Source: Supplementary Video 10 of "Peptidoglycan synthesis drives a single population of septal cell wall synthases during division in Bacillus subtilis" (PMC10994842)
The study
The authors image single molecules of PBP2B, a transpeptidase that helps build the septal cell wall, in live dividing Bacillus subtilis, and ask how its motion relates to cell wall synthesis and to treadmilling of the cytoskeletal protein FtsZ.

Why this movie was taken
It is one of two examples from cells (strain SH203, Δhag) carrying FtsZ(G106S), a mutant that can divide but has reduced treadmilling speed. No drug is added. Cells stand upright in agarose micro-holes, so a single division septum is viewed end-on. Grey signal is HaloTag–PBP2B, sparsely labelled with JFX554 ligand (250 pM) so that single molecules can be seen; brighter means more signal. The cells also express GFP–FtsZ as a septum marker, but it is not shown here. Rich medium, 30 °C, 100 µM IPTG, 0.075% xylose. HiLO illumination at 561 nm, 500 ms exposure, one frame per second; the printed clock (min:s) runs from 00:00 to 02:28. One panel. Scale bar 1 µm.

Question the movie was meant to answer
How, if at all, do labelled PBP2B molecules move at the septum in this FtsZ mutant?

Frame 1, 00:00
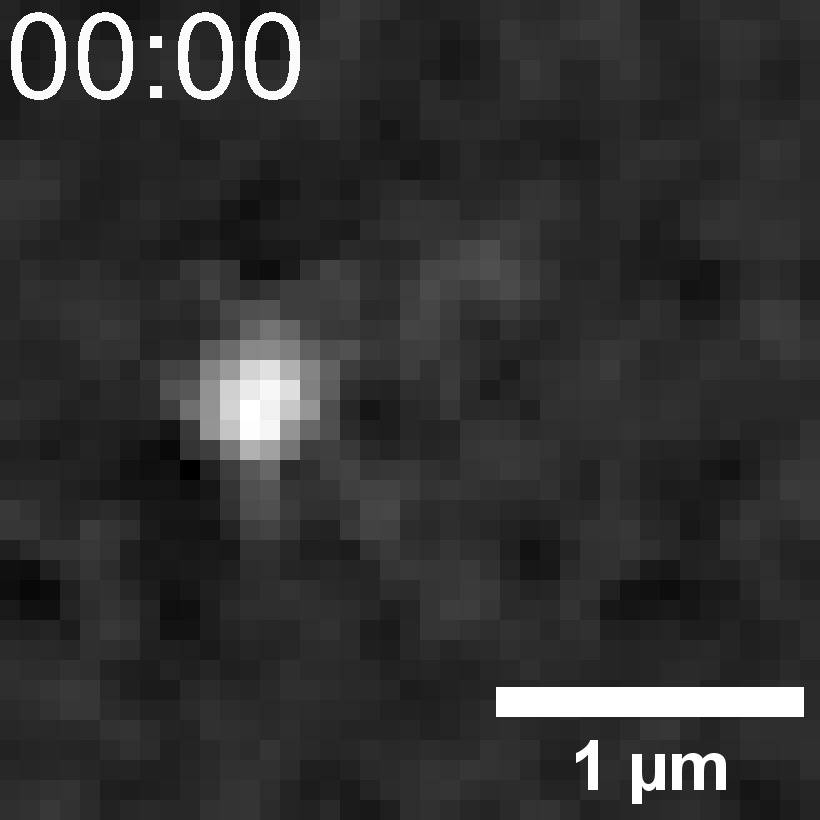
The system is the division machinery of one *Bacillus subtilis* cell, stood on end so that its septum lies roughly flat in view. FtsZ filaments treadmill around the inner face of the membrane, adding subunits at one end and losing them at the other. PBP2B is anchored in that membrane with its transpeptidase domain outside, where it crosslinks new peptidoglycan made with its partner glycosyltransferase FtsW, so that the septum grows inward.

A PBP2B molecule might be carried along by treadmilling FtsZ, be driven by its own wall synthesis, sit still, or switch between these. FtsZ(G106S) treadmills slowly, so it tests the first idea: if FtsZ sets the pace, PBP2B should slow too, whereas synthesis-driven motion should be largely spared.

At the start, one HaloTag–PBP2B focus stands out, close to the size of a diffraction-limited spot, which fits a single labelled molecule, though two close together cannot be excluded. Its compactness over a 500 ms exposure suggests that the protein is held in a complex, since a freely diffusing membrane protein would probably smear out. The unlabelled PBP2B is invisible, and without the FtsZ channel the septal ring can only be inferred. One frame cannot say whether this molecule is stationary or moving slowly.

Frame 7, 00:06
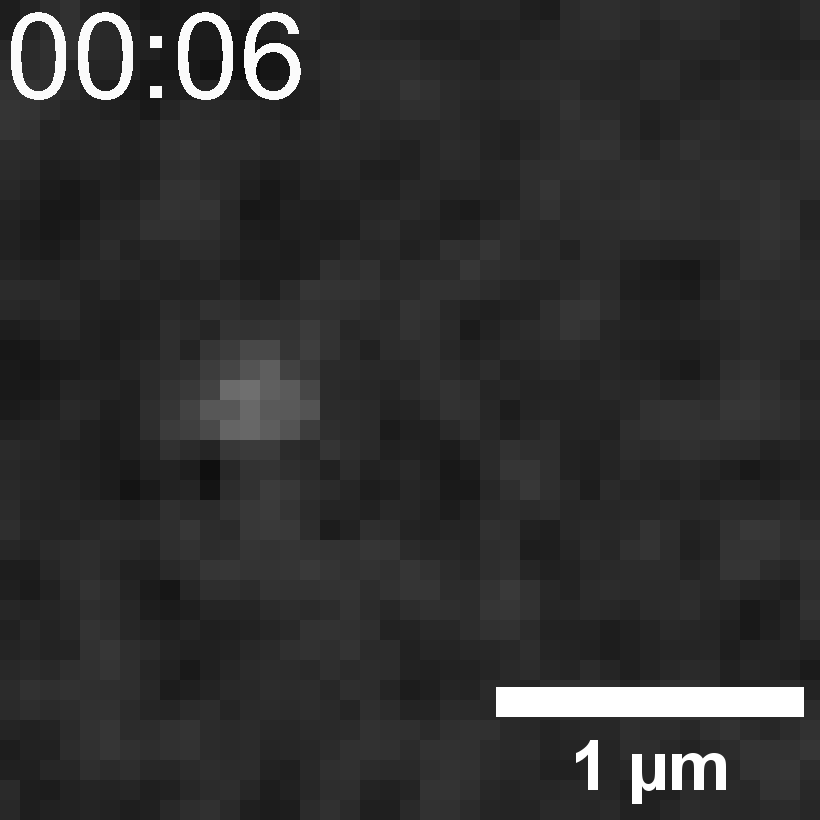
The labelled PBP2B molecule stays put at the division site for these six seconds. Its focus shifts by no more than about one pixel (roughly 65 nm) back and forth, with no steady direction, and it stays compact. Steady travel at 20 nm/s, for example, would have carried it about 120 nm, so sustained movement at that pace looks unlikely here. The molecule is probably held in a complex or against the wall without synthesizing processively. Very slow motion, including transport by sluggish FtsZ(G106S) filaments, could still hide within this short interval.

The signal holds for five seconds, then drops within one frame to a dim focus at the same place. That abruptness suggests that the JFX554 dye blinked or bleached partway through the exposure, or that one of two dyes went dark. PBP2B leaving the complex mid-exposure is also possible. If the focus brightens again at this spot, blinking would be favoured.

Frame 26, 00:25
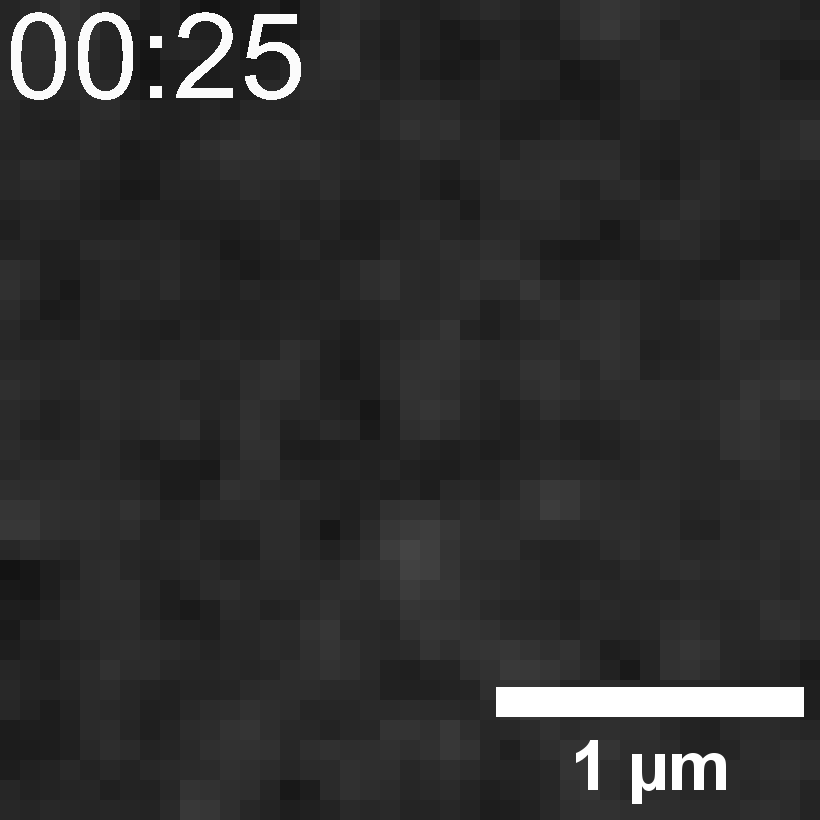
The labelled PBP2B molecule is no longer detectable at its site: the dim focus of 00:06 is gone by 00:07, and the site stays dark up to 00:25. That weakens the idea of a brief blink and favours permanent bleaching of the dye, or release of PBP2B from the complex that held it, though a long dark state is still possible. A bleached molecule may remain bound and active, so losing the signal does not measure how long PBP2B stays at the septum.

At 00:09 a faint, broad patch lies roughly 0.7 µm away. If this were the same molecule, it would have averaged over 200 nm/s, far faster than FtsZ treadmilling in wild-type *B. subtilis* (about 28 nm/s; PMC8079713), so free diffusion would be the likelier explanation. The patch barely exceeds background, however, as does a weak spot elsewhere at 00:25. Neither persists long enough to show directed motion, so this interval adds no evidence about what drives PBP2B in the FtsZ(G106S) mutant.

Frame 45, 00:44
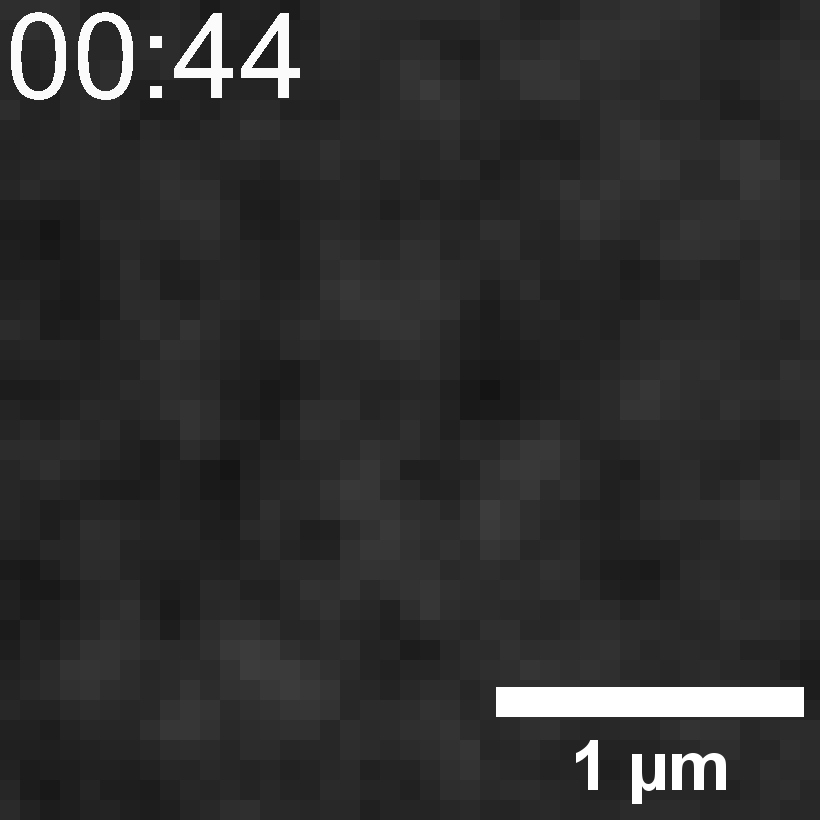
No labelled PBP2B molecule is detectably held at the septum between 00:25 and 00:44. The first molecule's site stays dark, and the faint patches elsewhere change place from second to second without standing clear of background. With the site now dark for over 30 s, a brief dye blink is still less likely, leaving permanent bleaching or release of PBP2B as the better explanations.

This silence does not mean that the septum is empty or idle. With so little ligand, most PBP2B is probably unlabelled, so the division machinery could be building wall unseen. Labelled molecules diffusing in the membrane could also blur into the background during each exposure, but none settles long enough to form a compact focus in even a single exposure. The interval therefore says nothing about PBP2B speed in FtsZ(G106S) cells; that needs another labelled molecule to be captured and stay bound.

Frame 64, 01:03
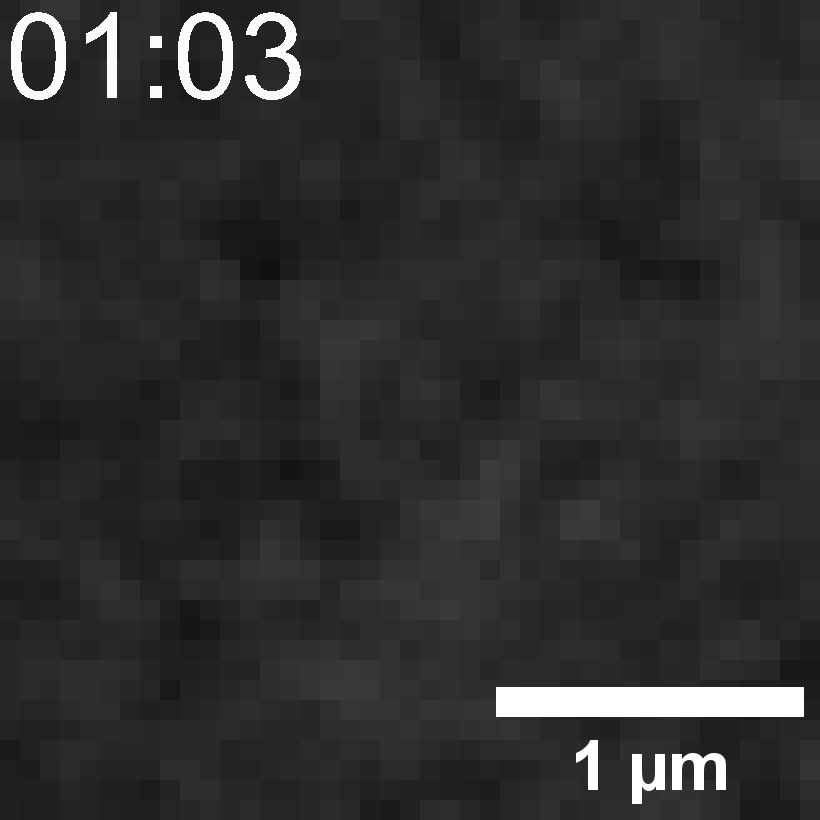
The septum shows no labelled PBP2B molecule held in place between 00:44 and 01:03. Faint patches come and go at different places in the frames examined, no brighter than the background flicker, and none forms a compact focus that persists or shifts steadily. The first molecule's site has now been dark for over 50 s, so its dye has probably bleached, or the protein has left.

About a minute in, the only molecule clearly captured is still the one seen at the start, stationary for roughly six seconds. No fresh labelled PBP2B has visibly docked for long since then, which is unsurprising if labelled copies are few and those already bleached stay invisible. Wall synthesis by unlabelled PBP2B could be continuing throughout. This stretch therefore neither supports nor weakens the idea that slow FtsZ(G106S) treadmilling limits PBP2B movement.

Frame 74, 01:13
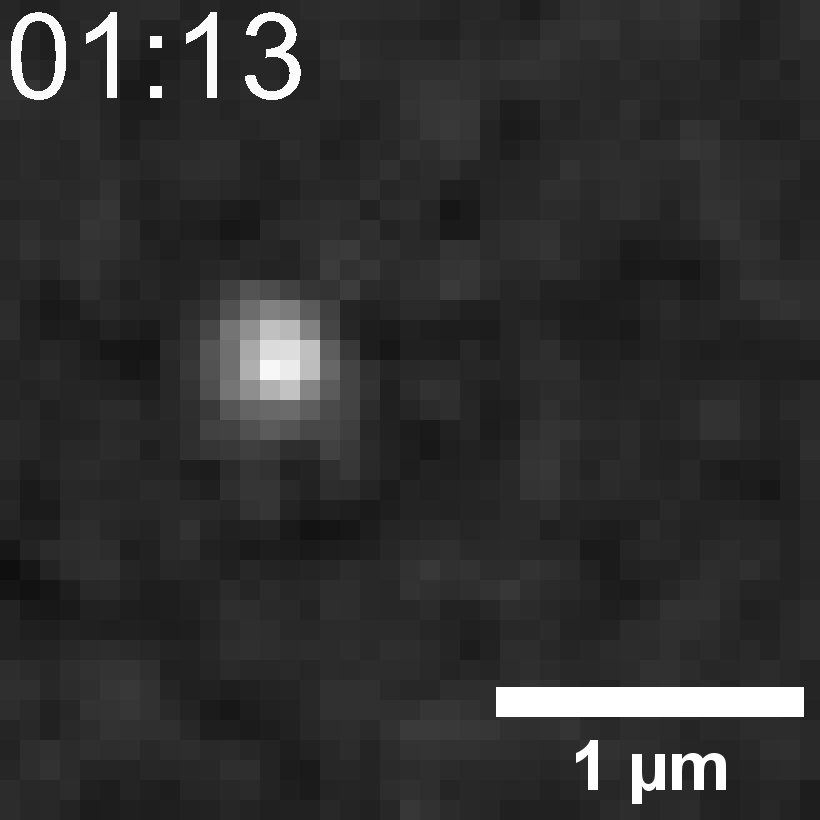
A labelled PBP2B molecule is now held in the membrane, probably captured by a division complex, after about a minute with none clearly bound. No focus stands out at 01:11, but by 01:13 a bright, compact one does, roughly 0.3 µm across at half its brightness. That is close to the diffraction limit, so the protein moved little during the 500 ms exposure.

The likeliest route is that PBP2B diffused in, too blurred to detect, and then docked on a septal partner. Alternatively, an already bound molecule's dye may have left a dark state, and a single frame cannot separate these. There is no trail of intermediate positions to suggest slow, directed arrival from elsewhere on the ring.

Capture alone does not show that PBP2B is synthesizing wall or riding on FtsZ(G106S). Steady travel over the coming seconds would indicate processive movement, whereas staying put would match the first molecule.

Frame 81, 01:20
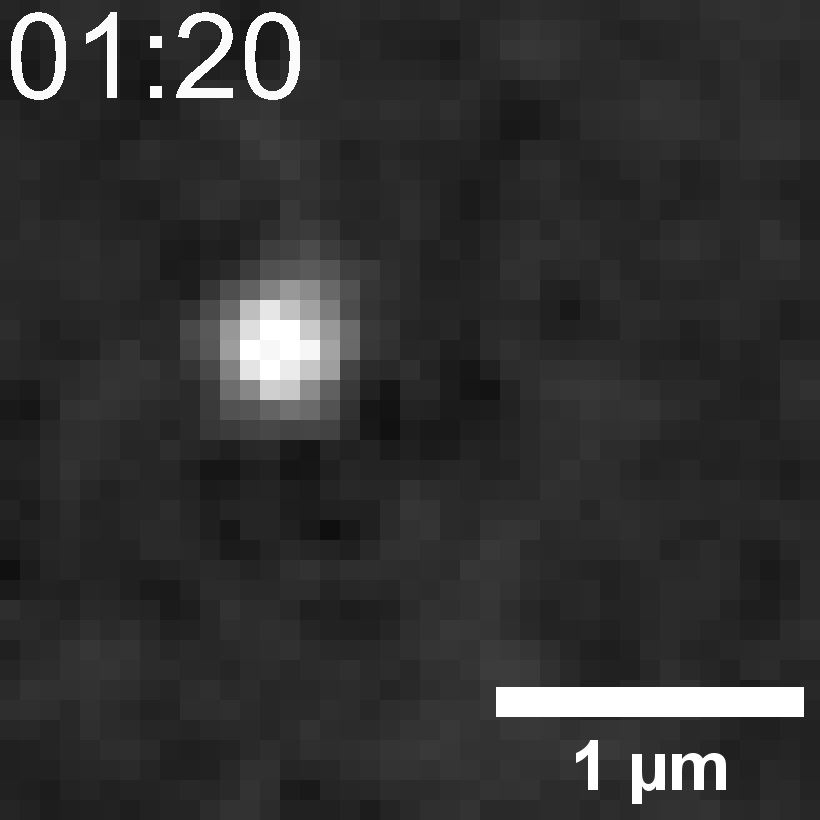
The labelled PBP2B molecule stays bound for these seven seconds, so the capture seen at 01:13 was not a fleeting encounter, but it does not simply sit still. In the first five seconds it moves about 50 nm in one direction, near 10 nm/s, and from 01:18 it holds its place. The shift is larger than the frame-to-frame scatter of roughly 10 nm, so localization error alone is a poor explanation. It stays well short of 20 nm/s, which would have carried it about 140 nm.

One short step cannot show processive movement. PBP2B could be starting a slow run along the septum, driven by wall synthesis or by sluggish FtsZ(G106S), and then pausing; it could also be settling into the complex that captured it, or the cell could have shifted slightly.

Its focus stays compact and bright throughout, which fits a molecule held in a complex. If the step was the start of a run, further movement in the same direction should follow; if it was settling or a nudge of the cell, PBP2B should now stay put.

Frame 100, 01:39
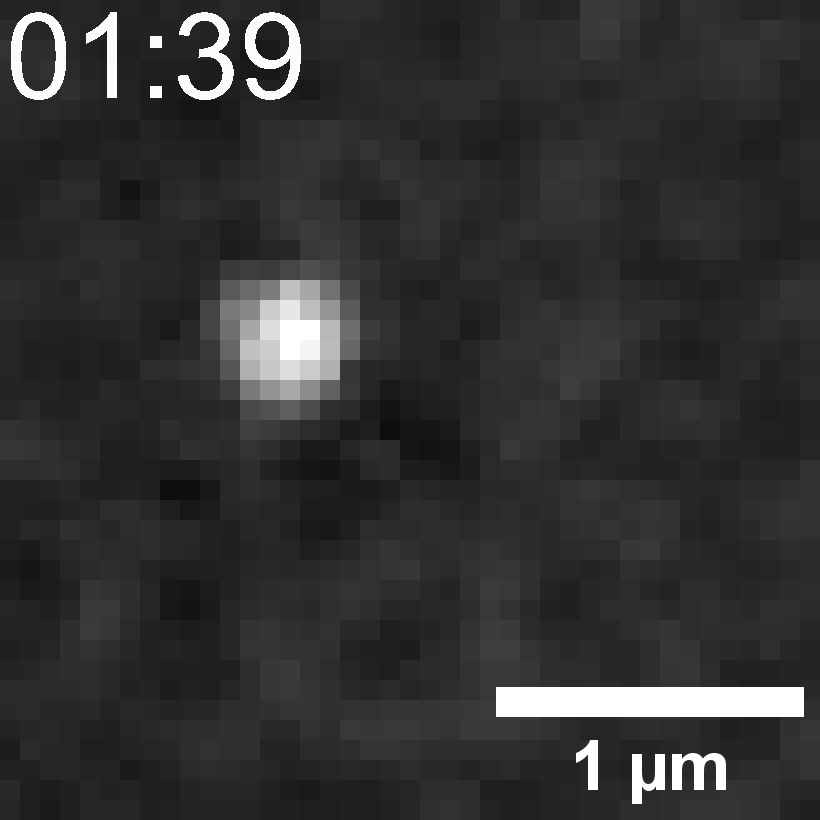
The labelled PBP2B molecule mostly pauses and then starts to move, now at least 26 s after its capture at 01:13. From 01:18 to about 01:32 it makes no forward progress and slips back by roughly 25 nm. It then advances about 60 nm by 01:39, near 9 nm/s, in broadly the same direction as its first step. Travel at 20 nm/s would have covered about 380 nm since 01:20, so the net gain of roughly 30 nm comes from a long hold and a late, slow advance.

The pause shows that bound PBP2B need not move all the time. It may be waiting for substrate or an active partner, or be anchored to the wall. It could also be tethered indirectly to an FtsZ subunit: subunits within a treadmilling filament stay still until the shrinking end reaches them, so slow treadmilling could prolong such a hold. With FtsZ unseen, these remain guesses, and a shift of the cell could still contribute.

The signal dims around 01:27 and recovers without a lasting drop, so this is probably flicker rather than PBP2B leaving.

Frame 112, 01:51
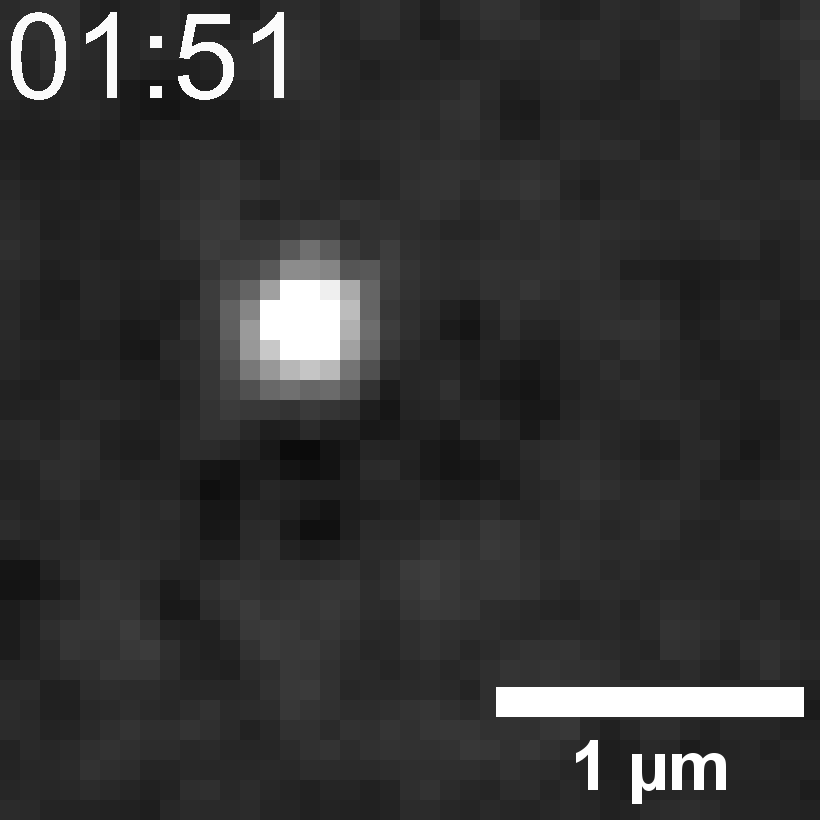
The labelled PBP2B molecule now travels steadily along the septum, at least 38 s after its capture. Between 01:39 and 01:51 it covers about 75 nm in one direction, close to 6 nm/s, continuing the advance that began around 01:32. The frame-to-frame scatter is only about 5 nm, so this is directed movement rather than jitter, though well short of the 240 nm that 20 nm/s would have given.

Slow processive travel of this kind could come from PBP2B working with its synthase partners, or from a link to sluggish FtsZ(G106S). In *E. coli*, septal synthases driven by wall synthesis move at about 9 nm/s, apart from FtsZ treadmilling (PMC9525312), so a pace like this does not require FtsZ. Drift of the cell or stage is still possible, as no second bound molecule is visible to serve as a reference.

The focus also brightens by about a third over several seconds and becomes slightly narrower. That gradual rise fits a molecule coming into better focus rather than a second labelled PBP2B docking, which should add signal in one step.

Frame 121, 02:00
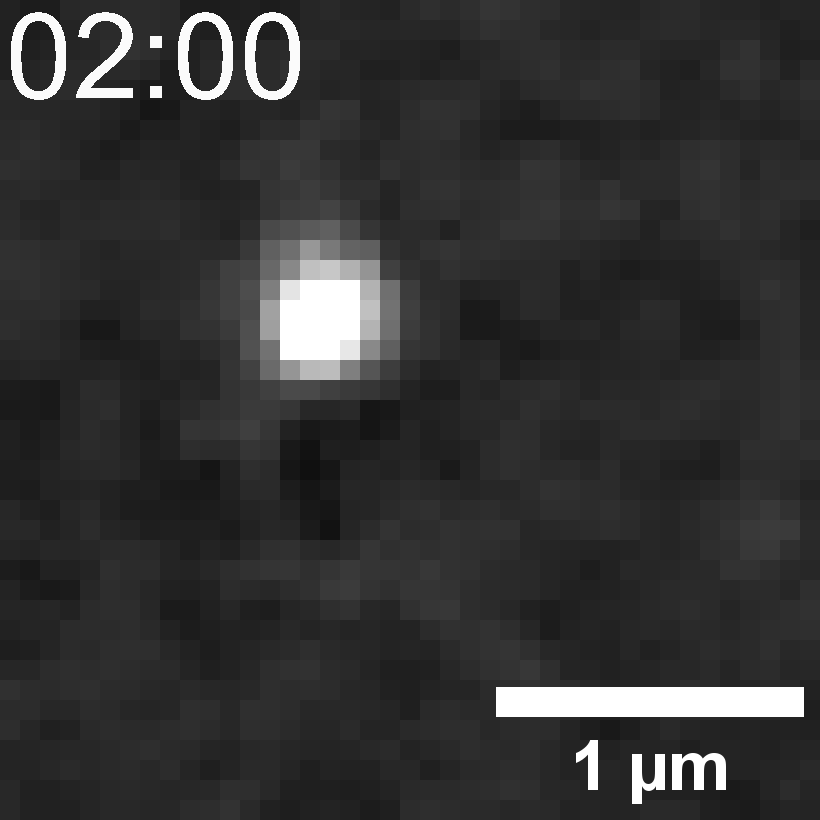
The labelled PBP2B molecule keeps travelling the same way, at least 47 s after its capture, so the movement seen by 01:51 is a sustained slow run. It covers about 70 nm in nine seconds, close to 8 nm/s, in small steps that add up rather than cancel. Travel at 20 nm/s would have covered about 180 nm.

Its heading has also turned gradually since the first step after capture. A bend like this is expected if PBP2B follows the circumference of the septum, and a drifting stage would give it only by coincidence. A slow turn or shift of the whole cell cannot be excluded without a second bound molecule as reference.

Slow processive movement is therefore the better reading. Wall synthesis, perhaps limited by substrate, could drive it, as could a link to sluggish FtsZ(G106S). The steady brightness and compact focus show that PBP2B stays in its complex while it moves, but this track alone cannot name the motor.

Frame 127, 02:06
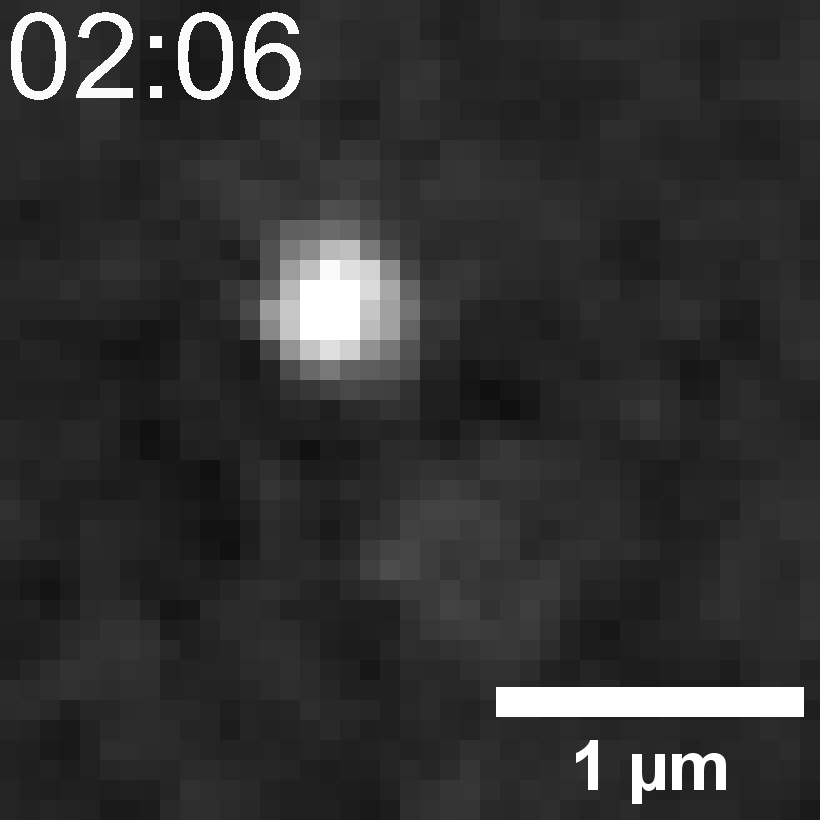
The labelled PBP2B molecule makes its fastest advance so far and then pauses, at least 53 s after its capture. It moves about 60 nm in the first five seconds after 02:00, close to 12 nm/s, in the same general direction as before, and from 02:05 it holds its place. Travel at 20 nm/s would have carried it about 120 nm by 02:06.

The pace is therefore uneven: PBP2B has now held, advanced at 6–8 nm/s, sped up and stopped again. A synthase that runs when substrate and partners are available and stalls when they are not could produce this, as could intermittent coupling to FtsZ(G106S). Smooth drift of the stage would be less likely to stop and start, although small jerks of the cell would look similar.

The focus dims slightly at the end, which is probably flicker. A broad, faint patch under 1 µm away at 02:06 rises above background, but was absent a second earlier and is too spread out for a held molecule. It is probably unbound PBP2B diffusing through, or out-of-focus signal.

